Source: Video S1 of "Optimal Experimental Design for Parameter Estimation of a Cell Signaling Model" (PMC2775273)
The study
The authors film single living, serum-starved NIH 3T3 fibroblasts under drug treatments and fit a differential equations model of PI3K signaling to the fluorescence, to estimate its kinetic parameters.

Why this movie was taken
It is the established, intuitively planned protocol. The cell carries three constructs: CF-p85 (CFP, FKBP and a PI3K-activating p85 peptide; cyan/blue), Y-PH (YFP on the PH domain of Akt, which binds the lipid PIP3; yellow/orange), and Lyn-FRB, which is targeted to the plasma membrane and not fluorescent. iRap is a compound that links FKBP to FRB; LY29 (LY294002) inhibits PI3K. There is no drug for the first 5 min; iRap is added at 5 min and LY29 10 min later. Labels printed in the frames give the drugs present (1 uM iRap and 25 uM LY29 at the end). The green square marks the region where fluorescence was measured. Spinning disk confocal, one frame per minute, clock 00:00 to 24:00 (min). No scale bar.

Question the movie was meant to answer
How are the two fluorescent constructs distributed in the cell over time, and does this change with either drug?

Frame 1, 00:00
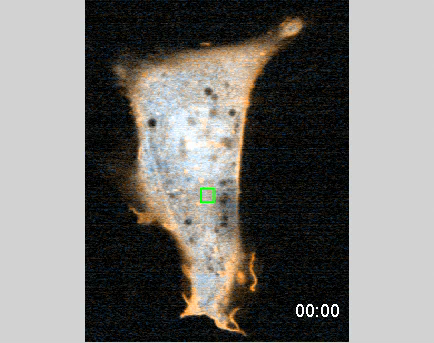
This fibroblast carries a PI3K switch that can be thrown from outside. PI3K phosphorylates PIP2 in the plasma membrane to PIP3, and phosphatases such as PTEN reverse this, so PIP3 reflects the balance between them. Y-PH shuttles between cytosol and membrane and reports that balance. CF-p85 should be largely inert while it floats free; iRap will tether its FKBP to Lyn-FRB, placing the p85 peptide and the endogenous PI3K it binds next to their substrate. LY29 will later block the kinase without undoing the tether, which should separate recruitment from lipid production.

No drug is present yet, and CF-p85 is spread through the cell body without marking the margin, as expected of an untethered protein. It is strongest in the central region, probably where the cell is thickest or over the nucleus. Y-PH is also in the cytosol but already outlines the lateral edges, the ruffled tail and the thin processes. Despite starvation, the cell therefore probably keeps some basal PIP3, although membrane folds and the high membrane-to-volume ratio of thin processes could add to this. Round dark spots exclude both proteins and are probably vacuoles or lipid droplets. The measured square lies in cytosol, so recruitment of either construct should register there as loss.

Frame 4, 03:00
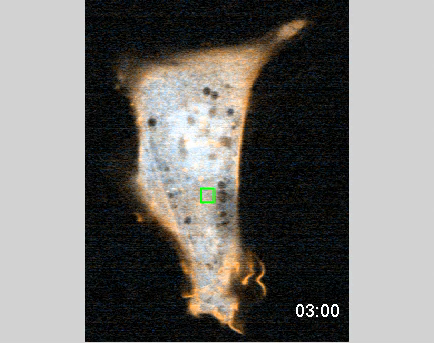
PIP3 production and removal appear to be near balance: with no drug yet, neither construct has changed compartment. CF-p85 still fills the cell body without lining the margin, as expected while nothing links it to Lyn-FRB, and Y-PH keeps both its cytosolic pool and its edge enrichment. The measured cytosol shows no obvious loss of either, so this is a usable baseline for the iRap step.

The membrane itself is not at rest. Beside the tail, the single curved Y-PH strand gives way to two, with faint signal around them by 02:00. They are probably edges or folds of a thin ruffling sheet cut by the confocal plane, rather than separate fibres. The lateral spike above the tail shrinks to a remnant by 02:00, while the tip of the opposite process changes from rounded to elongated. Actin turnover probably drives this remodelling, so local brightening of Y-PH here could come from folding membrane as well as from PIP3.

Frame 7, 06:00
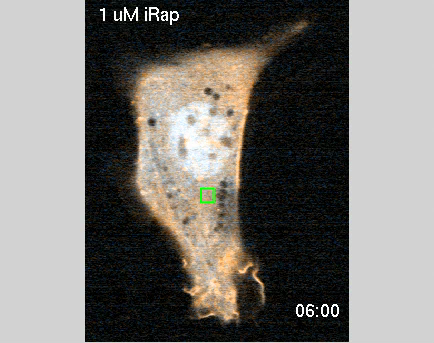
IRap has begun pulling CF-p85 out of the cytosol. At 05:00, when the drug label appears, CF-p85 still fills the cell body, but by 06:00 its cytosolic signal has dropped by about 15%, including around the measured square. The curved membrane strands beside the tail, which carried mainly Y-PH before, now carry clearly more CF-p85, as expected if iRap links FKBP to Lyn-FRB. Capture is therefore under way within a minute of the label, so the drug enters fast, but most CF-p85 is still free.

CF-p85 persists in a sharply bounded central oval, which now looks like the nucleus rather than simply thick cytoplasm; the dark spots inside it may therefore be nucleoli rather than vacuoles. Nuclear CF-p85 has not fallen at all, probably because it must exit through nuclear pores before meeting Lyn-FRB.

Cytosolic Y-PH is unchanged, and its apparent dominance there reflects CF-p85 leaving. Recruitment is thus visible before any clear PIP3 rise. The tail tip was already retracting before iRap, and the process at the opposite end was already dimming in both proteins and continues to, so this withdrawal need not be a drug response.

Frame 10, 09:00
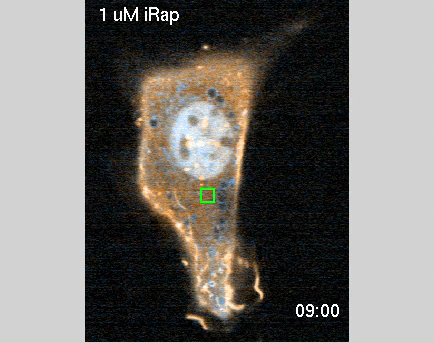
PI3K output now follows recruitment: PIP3 is probably rising, and Y-PH is moving from cytosol to membrane. Most of the cytosolic CF-p85 loss is over by 07:00 and it levels off by 08:00, whereas cytosolic Y-PH has barely begun to fall at 07:00 and is down by about a quarter at 09:00, including in the measured square. Neither protein faded during the drug-free minutes, so bleaching is unlikely to explain this. Tail folds gain both proteins, and for the same amount of CF-p85 they hold about a fifth more Y-PH at 09:00 than at 07:00, so stacked membrane alone is not the reason. Along the lateral margins Y-PH holds while a rim of CF-p85 appears. The lag fits a kinase that must be tethered before its lipid product can accumulate and hold the PH domain.

The nucleus keeps over nine tenths of its CF-p85 and has begun to lose Y-PH slightly faster, probably through the pores as the cytosolic pool falls. CF-p85 also gathers in patches beside the nucleus and around some vacuoles with little Y-PH. These may be endomembranes carrying Lyn-FRB but making little PIP3; full-length Lyn lies partly on punctate endomembranes in non-polarized MDCK cells (PMC5428707).

Small rings appear in the tail by 08:00, probably macropinosomes, and a new curved ruffle lies beyond its tip. PIP3 helps organize ruffles and macropinosomes in other cells (PMC4179697), but this tail was ruffling before iRap.

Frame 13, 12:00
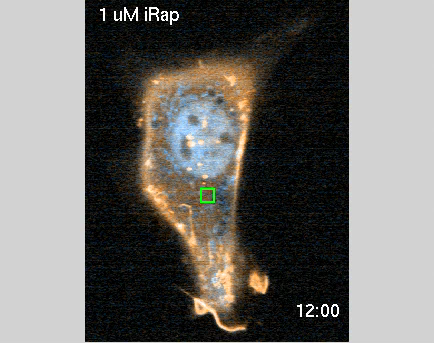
PIP3 is probably still accumulating several minutes after CF-p85 capture, because Y-PH keeps draining from the cytosol, including the measured square, while it thickens along the tail-side flanks and gathers in patches at the cell's upper corners. Cytosolic CF-p85 is already flat, so the slow phase is lipid build-up rather than recruitment. On the tail folds Y-PH rises by roughly another third for the same amount of CF-p85, which points to more PIP3 per membrane and not just more membrane.

The nucleus gives up Y-PH faster now, about a quarter of it between 09:00 and 12:00 against less than a tenth of its CF-p85. Nuclear Y-PH probably leaks out through the pores as membrane PIP3 depletes the cytosolic pool, and CF-p85 probably lags because it is larger and may carry PI3K with it. The perinuclear CF-p85 patches stand out more as Y-PH fades around them.

The tail's membrane is remodelling strongly. The ruffle beyond its tip lengthens into a looped ribbon, while the side sheet shortens and folds into a compact mass by 12:00. Two strands near the flank join into a hook, probably a surface fold. PIP3-driven Rac and actin activity could contribute.

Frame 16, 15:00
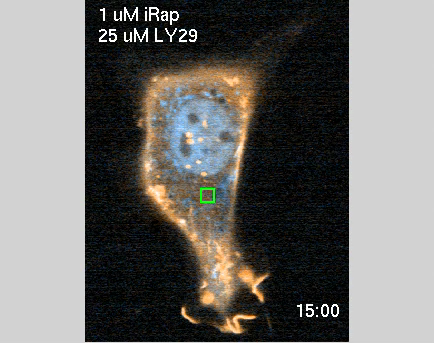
PIP3 production and removal are probably reaching a new balance under iRap: the measured cytosol stays low in both constructs with little further loss of Y-PH, while the margins keep their Y-PH. The tail folds agree, since the Y-PH they hold for a given amount of CF-p85 has stopped climbing, although their brightest parts are too saturated to show a small rise. The LY29 label appears at 15:00, but Y-PH has not visibly returned to the cytosol. This frame therefore serves as the reference for inhibition, much as 05:00 did for iRap.

The nucleus is not yet at balance. Its Y-PH keeps falling after the cytosol has levelled, and its CF-p85 declines slowly, so exchange through the pores lags. Outside it, CF-p85 stands out in small puncta, probably endomembranes as suggested earlier.

The membrane is still far from static. The compact mass beside the tail sprouts forked arms by 14:00, the ribbon beyond the tip breaks up into a rounded body and separate curved strands, and Y-PH thickens into a lump at the flank's bend. The hooked fold meanwhile loses its curve. Sustained PIP3 may be feeding actin-driven ruffling. The cell as a whole is still drawing in, and its outline covers about 15% less area than when iRap was added, so this ruffling does not spread it.

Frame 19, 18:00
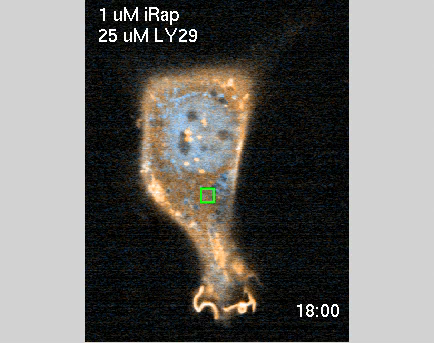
LY29 is now shutting off PIP3 production while the tether holds, so the two constructs part ways. Y-PH begins to refill the cytosol by 16:00, within a minute of the label, and by 18:00 the cytosol around the nucleus and measured square has regained nearly half of what it lost under iRap. Bleaching cannot produce that rise. With the kinase blocked, phosphatases such as PTEN are probably depleting PIP3 and releasing the PH domain. The tail folds lose Y-PH relative to CF-p85 over the same minutes, so the membrane shows the change as well as the cytosol. Edges and flank patches still hold Y-PH, so release is incomplete.

CF-p85 shows no matching return beyond a slight rise in the square: it stays in its puncta and along stretches of margin, as expected if inhibition leaves the iRap link intact. The nucleus follows late, with Y-PH rising only from 17:00, probably by re-entry through the pores, while its CF-p85 keeps declining.

The ribbon beyond the tail is continuous again at 16:00, so its earlier break-up was probably partly a sectioning effect. It then draws in and crumples against the tip, while the forked arms dwindle. Falling PIP3 may weaken actin-driven ruffling, though this membrane was restless throughout.

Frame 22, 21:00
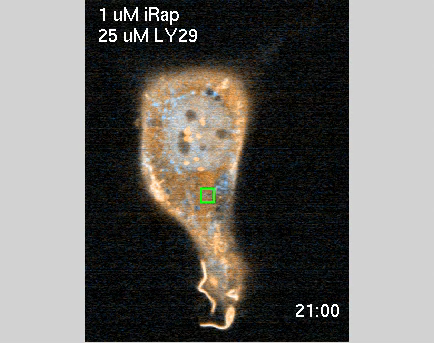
With LY29 still blocking PI3K, PIP3 probably keeps falling: Y-PH continues to fill the cytosol around the nucleus and in the measured square, having regained about 70% of its iRap loss, though the gain per minute is now smaller. Y-PH patches at the upper corners shrink, while the flanks still hold some. CF-p85 creeps up only slightly in the cytosol, so the tether still holds.

The nucleus shifts steadily from CF-p85 dominance toward an even mix, which fits released Y-PH re-entering through the pores while CF-p85 slowly leaves. Small Y-PH-rich spots within its outline barely change, so they are probably aggregates or vesicles independent of PIP3.

Ruffling has not stopped. The fold beside the tail straightens, briefly branches at 20:00 and then loses the branch, while a new curved strand appears beyond the tip and lengthens by 21:00. This weakens my suggestion that falling PIP3 was quieting the ruffles. Stacked membrane probably keeps these strands bright, but they hold less Y-PH for the same CF-p85 than at 18:00, which suggests their PIP3 is still declining.

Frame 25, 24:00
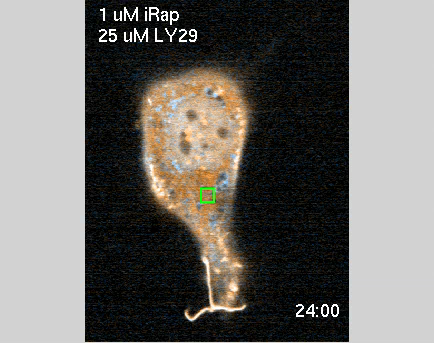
PIP3 is probably nearing a low level set by residual kinase activity and the phosphatases: nine minutes into LY29, Y-PH gains only slightly more cytosol, including in the measured square, and has regained about four fifths of what it lost under iRap. The tail-side flank patch thins and breaks into smaller spots richer in CF-p85, and the upper-corner patches fade. CF-p85 stays in its puncta and along these margins without refilling the cytosol. Blocking the kinase has therefore largely reversed the lipid reporter but not the recruitment, which is the separation the protocol was built to show.

Nuclear Y-PH rises further while nuclear CF-p85 declines, and the small Y-PH spots stand out less against that rising background, consistent with continuing slow exchange through the pores.

The tail strand meets the one beyond the tip by 22:00, then loses its kink and is straight by 23:00. They are probably connected edges of one thin sheet coming under tension. For the same CF-p85 they now hold little more Y-PH than at 07:00, before most PIP3 built up, so this remodelling probably does not need high PIP3, and stacked membrane probably accounts for much of their brightness. The cell body has meanwhile narrowed and rounded, and the cell covers about a quarter less area than when iRap was added.

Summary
This fibroblast separates enzyme recruitment from lipid production. From 00:00 to 05:00, before drug, CF-p85 floats through cytosol and nucleus, while Y-PH is also in both, with some edge enrichment, probably basal PIP3 plus folded membrane. iRap is labelled at 05:00. CF-p85 starts leaving the cytosol by 06:00, most of the loss is over by 07:00 and it levels off by 08:00, as expected if FKBP is linked to Lyn-FRB. Y-PH follows more slowly, draining from 07:00 to 12:00 and then holding level to 15:00. This lag fits tethered PI3K making PIP3 until phosphatases balance it. LY29 is labelled at 15:00. Y-PH is refilling the cytosol by 16:00 and has regained about four fifths of its loss by 24:00, as expected when phosphatases clear PIP3 without resupply. CF-p85 shows no comparable return, so the tether appears to hold. Nuclear Y-PH falls and recovers behind the cytosol, and nuclear CF-p85 declines slowly from 07:00, probably limited by passage through the pores. Ruffling continues in every phase, while the cell draws in steadily from before the first drug.

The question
Before drug, both constructs fill cytosol and nucleus, and only Y-PH clearly marks edges (00:00 to 05:00). iRap moves CF-p85 from cytosol to margins, folds and internal puncta, mostly within two minutes (05:00 to 07:00). Y-PH then shifts to the membrane over several minutes (07:00 to 12:00). LY29 returns Y-PH to the cytosol (16:00 to 24:00) but leaves CF-p85 depleted there. The movie answers clearly for the direction and order of these changes. A second filmed cell (Video S2) supports the separation: given iRap with 8.7 uM LY29, it loses cytosolic CF-p85 within two minutes but keeps Y-PH there until LY29 is lowered. Amounts are less certain: bright edges saturate, the cell changes shape, and no vehicle-only cell is shown. Bleaching looks minor, since neither construct faded before drug. PIP3 itself is inferred.

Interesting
1. CF-p85 gathers in perinuclear puncta with little Y-PH (09:00 to 24:00). Lyn-FRB on endomembranes could capture it where little PIP3 accumulates. The puncta are clear, and the other filmed cells also gain CF-p85-rich internal patches; their identity is a guess. Test with tagged Lyn-FRB, Golgi and endosome markers, and an FRB-lacking control.

2. The cell loses about 30% of its outlined area from 00:00 to 24:00. The upper process is already dimming and blurring by 05:00, has lost over half its signal by 09:00 and is only a trace by 18:00, while the body narrows and rounds. This starts before any drug, and the other two cells show no comparable shrinkage, so it is probably this cell's own retraction, with the process perhaps lifting out of focus. The change is certain, its cause is not. Test with z-stacks of vehicle-only, iRap-only and LY29-only cells.

3. Tail folds report PIP3 from the membrane side. For the same amount of CF-p85, their Y-PH rises from 07:00 to 12:00, holds to 15:00 and falls from 16:00 to near its 07:00 level by 24:00, mirroring the cytosol, yet the folds keep remodelling. Ruffling may therefore not need high PIP3. I am moderately confident, because CF-p85 only approximates membrane amount. Test with an inert membrane marker, a Rac inhibitor and a PIP3-blind PH mutant.

